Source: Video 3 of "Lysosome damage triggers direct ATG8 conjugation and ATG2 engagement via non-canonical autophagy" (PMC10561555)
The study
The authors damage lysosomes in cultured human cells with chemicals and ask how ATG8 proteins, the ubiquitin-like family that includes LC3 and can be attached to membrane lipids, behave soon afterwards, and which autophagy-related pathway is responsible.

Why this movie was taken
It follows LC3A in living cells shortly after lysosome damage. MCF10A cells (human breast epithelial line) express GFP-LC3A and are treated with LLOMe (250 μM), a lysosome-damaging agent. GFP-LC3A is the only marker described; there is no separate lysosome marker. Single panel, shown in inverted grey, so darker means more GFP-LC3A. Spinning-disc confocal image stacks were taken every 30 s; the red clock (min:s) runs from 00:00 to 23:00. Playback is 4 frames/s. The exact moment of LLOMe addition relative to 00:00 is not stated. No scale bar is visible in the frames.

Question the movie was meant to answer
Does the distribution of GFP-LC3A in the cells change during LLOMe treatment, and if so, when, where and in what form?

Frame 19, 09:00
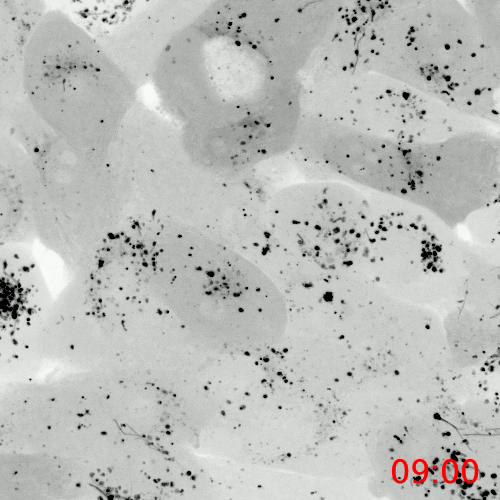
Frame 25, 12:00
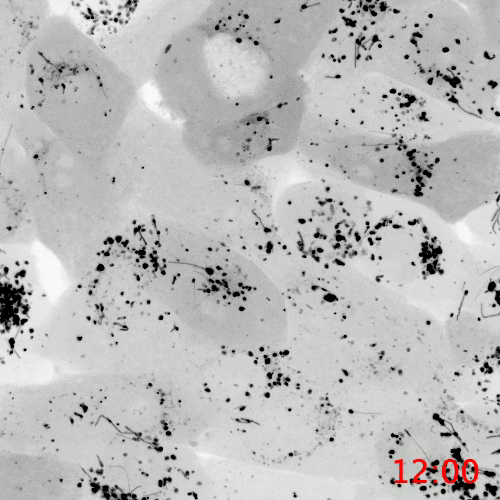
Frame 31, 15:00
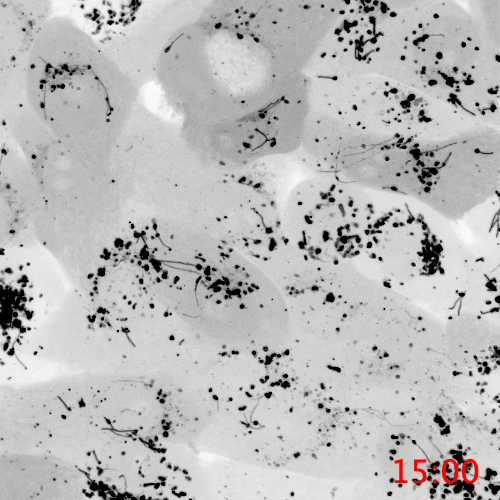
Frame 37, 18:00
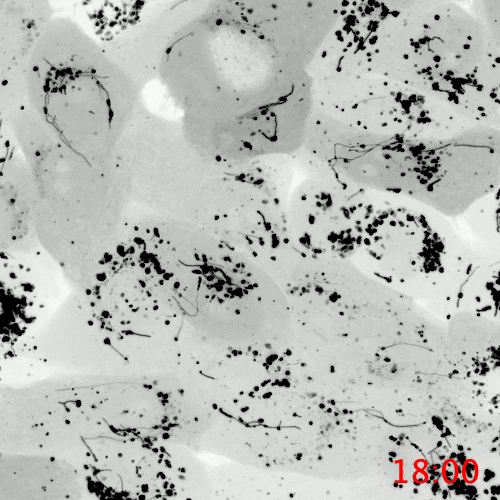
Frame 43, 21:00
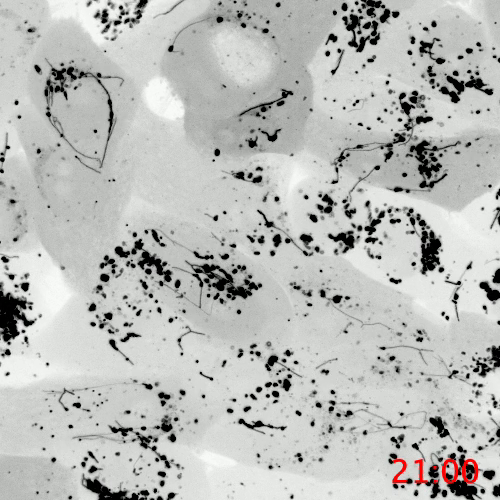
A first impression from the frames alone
LC3A-loaded vesicles grow long, dynamic LC3A-positive tubules after a lag. Faint tails appear by about 07:00 and clear threads by 08:00-09:00, some minutes after vesicles begin to gain LC3A in the earliest cells. The threads later span much of some cells, and they grow, shorten, bend and thicken through 23:00. The background predicts redistribution but does not mention tubules. Tubulation of LLOMe-damaged lysosomes is known from other work. An extensive, persistent LC3A coat along the tubules themselves is worth following, because it means that lipidated LC3A either spreads into the tubules or is added there. That the tubules come from lysosomes is inference.

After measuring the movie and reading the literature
LC3A-coated tubules sprout from damaged lysosomes
After a lysosome-damaging drug, spots that gather the protein LC3A sprout long, moving LC3A-coated threads within minutes, which is what the source paper itself reports.

What cannot be tested here comes first: this movie has one marker, no untreated time course and no perturbation, so the source of the tubules and the way LC3A reaches them are not decided by it.

The observation is real. Threads are clear in 10 of 13 puncta-rich areas; a far-left cluster, a top-edge cell and a centre-right arc show none clearly. Puncta area is flat until about 03:30 and then rises more than six-fold. Tails appear by 07:00-08:00 in the lower-right cell, and in the top-left cell a branching basket bends and retracts until 23:00. Tubules recur in 4 of 4 other LLOMe movies, sparsely in Video 1 and in crops chosen for them in Videos 4-6. Both detectors include false lines, cell edges and bead chains, and vesicle swelling is partly saturation.

The interpretation needs two corrections. First, the lag holds for areas (6 of 6, 3-5.5 min, approximate) but not for each vesicle: of five single events, three load first and two show a tubule beside a still-faint spot. Second, origin. The paper finds LAMP1 on puncta but not on tubules (Fig. 2F). The first reader's refutation required no lysosomal protein and no connection to vesicles; connections are seen, so lysosomal origin survives, but membrane continuity is inferred.

The finding is the paper's own. Its abstract names it, the text cites this movie for it, and Fig. 2D prints this field with arrows. The authors add scission, nocodazole block, ATG13 independence and all ATG8s. LRRK2 inhibition was verified (Fig. S2C) and did not clearly reduce tubules. One point cuts the other way: Fig. 2H shows fewer tubules with Vps34 inhibitor, roughly half by eye, which the text reports only as no increase. Fig. 1A shows the puncta response to LLOMe and GPN without marking tubules.

The nearest later paper opened, on tributyltin, already credits Cross et al. for LC3-positive tubular lysosomes, and LAMP1-negative damage tubules were known from LRRK2 work. What remains is minor: shaft LC3A rose about fourfold in 2 of 2 tubules measured, compatible with spreading or local addition, and already visible though not quantified in Fig. 2E. GPN puncta show no tubules by eye in one movie, but my detector could not confirm that absence. Correct, already reported, low score.

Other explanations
1. LRRK2-driven tubulation (LYTL). For: LLOMe-induced and LAMP1-negative too (review). Against: MLi2 blocks pRab10 (Fig. S2C) without a clear fall in tubules (Fig. 2H). About 0.05.
2. Autophagic lysosome reformation or the TBC1D15 route. For: LC3-linked; tubules look fewer with Vps34 inhibitor. Against: tubules form in ATG13 KO and earlier than described for TBC1D15. About 0.05.
3. LC3A marking tubules of another organelle that touch the puncta. For: LAMP1-negative; 2 of 5 events show a tubule beside a faint body. Against: threads extend from puncta and fragment. About 0.1.
4. Artefact (saturation, cell edges, bead chains). For: both detectors pick some up. Against: unsaturated threads change shape and recur in 4 of 4 other LLOMe movies. Under 0.01.
5. Within the best explanation, spreading versus local conjugation of LC3A: both fit the shaft rise; not separable here.

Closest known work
Nearest: PMC10561555 (the source, opened): same observation, same movie, more tests. Left as new: nothing in the main finding; only small timing details (mixed order, shaft brightening). Fig. 2E already shows a faint spot growing a tubule that darkens.
PMC13086666 (opened, passages): tubular LC3-positive structures after tributyltin, crediting Cross et al. for LC3-positive tubular lysosomes; different agent.
PMC11983544 (opened, passages): review; LRRK2-driven tubules lack LAMP1/LIMP2. Same marker absence, different kinase dependence.
PMC12459091 (opened, key words only): LRRK2/JIP4/RILPL1 tubulation; passages returned show no LC3 coat on tubules.
Bhattacharya et al. 2023 (TBC1D15): not found or opened; known only through the source paper.

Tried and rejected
GPN-versus-LLOMe by detector: rejected; the loose one scores GPN bead chains at up to 1106 px, similar to Video 1 (1247 px), and the strict one scores Video 1 and GPN alike until late and misses visible Video 1 tubules. GPN absence therefore rests on the eye. Shaft width as thickening: rejected, 5-11.5 px and unstable because two tubules enter the window. A fixed lag for every vesicle: rejected, 2 of 5 events against. A lower-centre crop tried as a sixth event showed no usable tubule. Video 5 shaft values after 08:30 dropped because the tubule retracts and vesicles enter the window.

